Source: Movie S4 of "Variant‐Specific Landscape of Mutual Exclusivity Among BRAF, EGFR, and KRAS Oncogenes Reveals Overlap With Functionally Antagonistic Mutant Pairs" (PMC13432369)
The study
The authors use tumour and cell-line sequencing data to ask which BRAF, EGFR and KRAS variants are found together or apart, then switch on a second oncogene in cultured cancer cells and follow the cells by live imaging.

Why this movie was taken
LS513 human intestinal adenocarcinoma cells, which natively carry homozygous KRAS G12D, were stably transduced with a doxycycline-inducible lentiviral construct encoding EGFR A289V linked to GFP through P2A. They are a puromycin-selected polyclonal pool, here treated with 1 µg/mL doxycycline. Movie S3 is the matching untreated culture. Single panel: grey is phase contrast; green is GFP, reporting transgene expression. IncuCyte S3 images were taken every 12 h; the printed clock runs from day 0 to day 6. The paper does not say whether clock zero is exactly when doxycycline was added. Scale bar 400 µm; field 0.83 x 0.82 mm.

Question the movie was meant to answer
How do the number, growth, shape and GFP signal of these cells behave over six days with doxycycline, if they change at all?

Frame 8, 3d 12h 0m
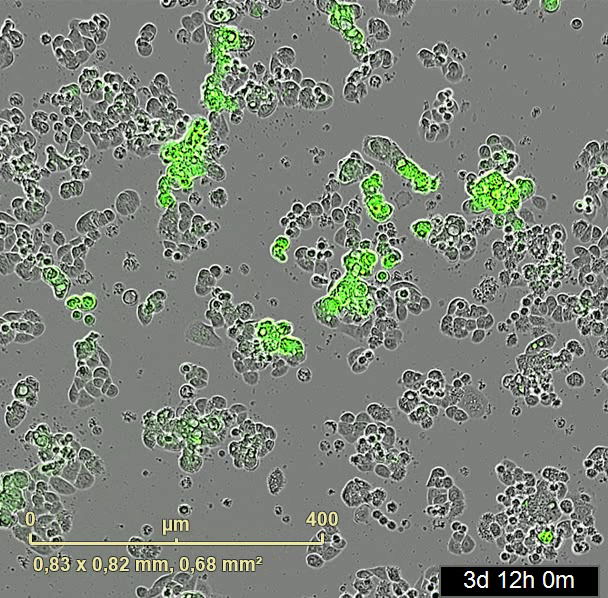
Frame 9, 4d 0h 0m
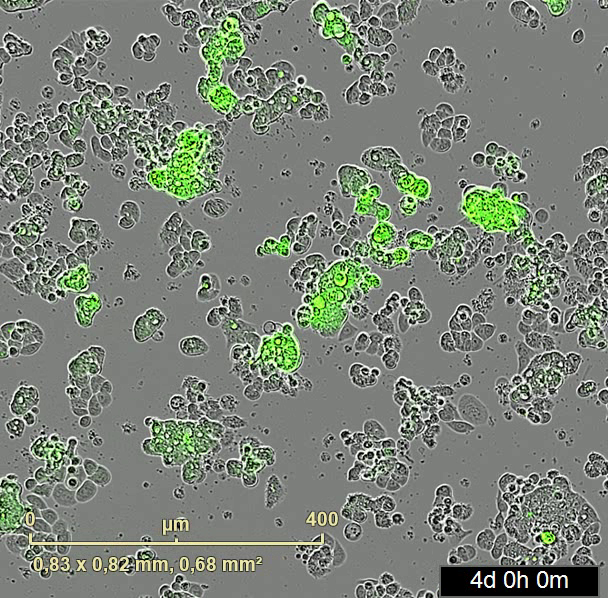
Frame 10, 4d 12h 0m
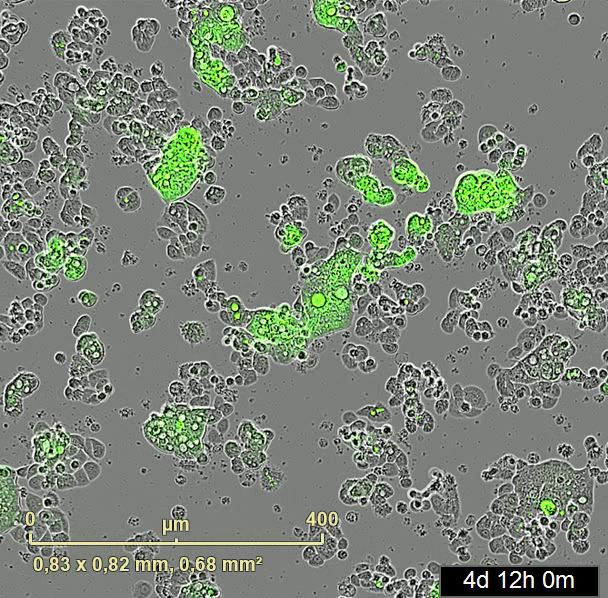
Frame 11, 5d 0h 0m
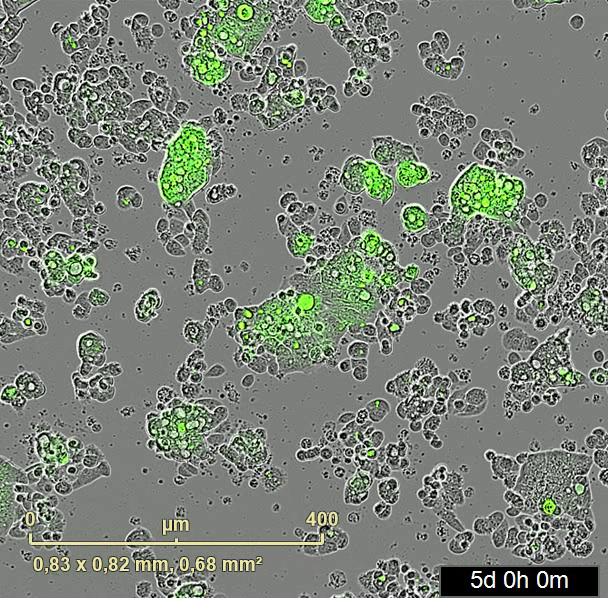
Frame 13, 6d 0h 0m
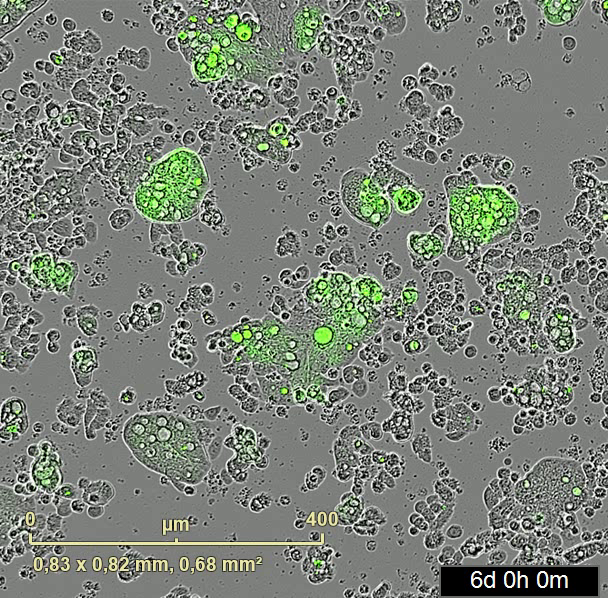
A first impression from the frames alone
Lumpy GFP-positive clusters become one continuous, borderless sheet: possible cell-cell fusion. Seen: separate positive clusters at 3d 12h become smooth by 4d, then form a sheet with no visible internal borders and fairly even GFP in its thin part. By 5d the neighbour is continuous with it and the sheet is about 200 µm across. Inference: the cells may form a syncytium, or they may be a very flat, tightly joined epithelium whose borders phase contrast cannot resolve. The untreated culture (S3) also makes borderless sheets without GFP, so EGFR A289V is not required, but the receptor could increase their frequency or lifetime. Fusion in this carcinoma line would be unexpected, and the background does not mention it.

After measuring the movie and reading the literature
Smooth green sheet is probably ordinary epithelial spreading
In one movie, clumps of green colon-cancer cells flatten and two of them join into a sheet without visible cell borders; similar sheets form without the added receptor, and green stays uneven inside, so fusion is untested and not needed to explain it.

Whether these cells fuse was not tested: nothing in the movie marks nuclei, membranes or GFP exchange. What can be seen is narrower. In one field of induced LS513 colon carcinoma cells, one pair of green colonies is separate at day 4 and forms one object at day 4.5, spreading to about 19,000 square micrometres at day 5. A third colony at the top edge spreads likewise. Thin parts show no cell borders: three boxes score 35-46 ridges per mm against 94-129 for visible cells. That is near the floor on bare plastic, and vacuoles also trigger the detector, so it says only that borders are unresolved.

"Fairly even" GFP does not hold across the sheet. Medians run from 3.5 to 55 inside the day 5 complex, and unequal lobes remain at day 6. A line at day 5.5 crosses from bright to nearly GFP-free, cell-textured ground and back. Free GFP should even out across one cytoplasm in well under 12 hours, so several cells are more likely than one (inference). But the sharper test was mixed. Of five internal steps only one was as sharp as a free cell edge with no clear phase border, one sharp step had a border-like ridge, and three were broad gradients of 25-44 micrometres. The clearest grey patch was also slightly above background. Thickness or overlapping cells could produce these patterns.

The stronger point comes from the controls. The only untreated LS513 movie has equally borderless sheets, one of about 10,000-13,000 square micrometres. One low-resolution GFP-only still with doxycycline seems to show about three smooth flat patches. So the appearance does not require induction of the receptor; whether control sheets are themselves unfused is also untested. Cohesive epithelial spreading in a mosaic pool, about a quarter GFP-positive at 48 hours, is the simplest account, about 75% likely. Local fusion or giant cells remain possible, about 12%, and whole-sheet fusion about 7%. A receptor effect on how often or how long sheets last cannot be judged from one field each at different densities.

The source paper reports decline, shrinkage, detachment and death, not sheets. Its Fig 5C panel of these colonies, captioned day 6, looks like clock day 4, before they joined. The nearest opened paper shows fusion into giant cells in other colon lines after chemical stress, with two colours. What is left here is an undescribed look, without a shown mechanism.

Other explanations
1. One syncytium across the whole sheet, about 7%. For: borders unseen, joining within 12 h, broad GFP gradients in 3 of 5 steps. Against: lobes remain unequal for 24 h, near-zero GFP areas, one sharp step without a clear border, outlined rim cells. 
2. Local fusion or multinucleate/polyploid giant cells inside an otherwise cellular sheet, about 12%. For: documented in HCT116 and LoVo colon lines, mostly after CoCl2; nothing here excludes it. Against: no positive evidence, as nuclei are not resolved.
3. Mucus, debris or dying cells giving the smooth look, about 6%. For: more Annexin V in the paper, integrated GFP 513,866 to 354,037 from frame 10 to 13, much debris. Against: the sheet spreads and keeps texture and GFP.
Untested add-on: EGFR A289V changing sheet frequency or lifetime. S4 sheets outlast those in S3, but S3 is denser and there is one field each.

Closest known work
Nearest for the proposed process: PMC6558479 (opened in passages). Two-colour mixing shows fusion contributing to giant cells in HCT116 and LoVo after CoCl2; control table values are 0.01-0.02. Same: colon carcinoma, giant borderless cells. Differs: stress-induced giant cells with two-colour evidence, not LS513 sheets.
Nearest for the experiment: PMC4478584 (eLife 2015, opened in passages). A second EGFR or KRAS oncogene causes vacuoles, ruffling, macropinocytosis and loss of viability. Same: inducible double oncogene. Differs: lung lines; no sheets in the passages returned.
PMC5302973 (opened in passages): GFP-control LS513 keep epithelial features; no borderless sheets in the passages read.
PMC1977598: search result only.
What is left as new: only an undescribed look of LS513 colonies in these movies, seen with and without induction; no new mechanism.

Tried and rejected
Ridge detection: separates cobblestone from sheet, but thin sheet is near the floor and vacuoles also trigger it, so it shows only unresolved borders. Step widths: 1 of 5 supports a hidden border, 3 of 5 are broad, so not decisive. Integrated GFP as a conservation test: rejected, since bridging material joins the object and expression changes. S3 versus S4 sheet lifetime: rejected, as density differs and n is one field each. Searches found no LS513 sheet paper; absence from these searches is weak evidence.

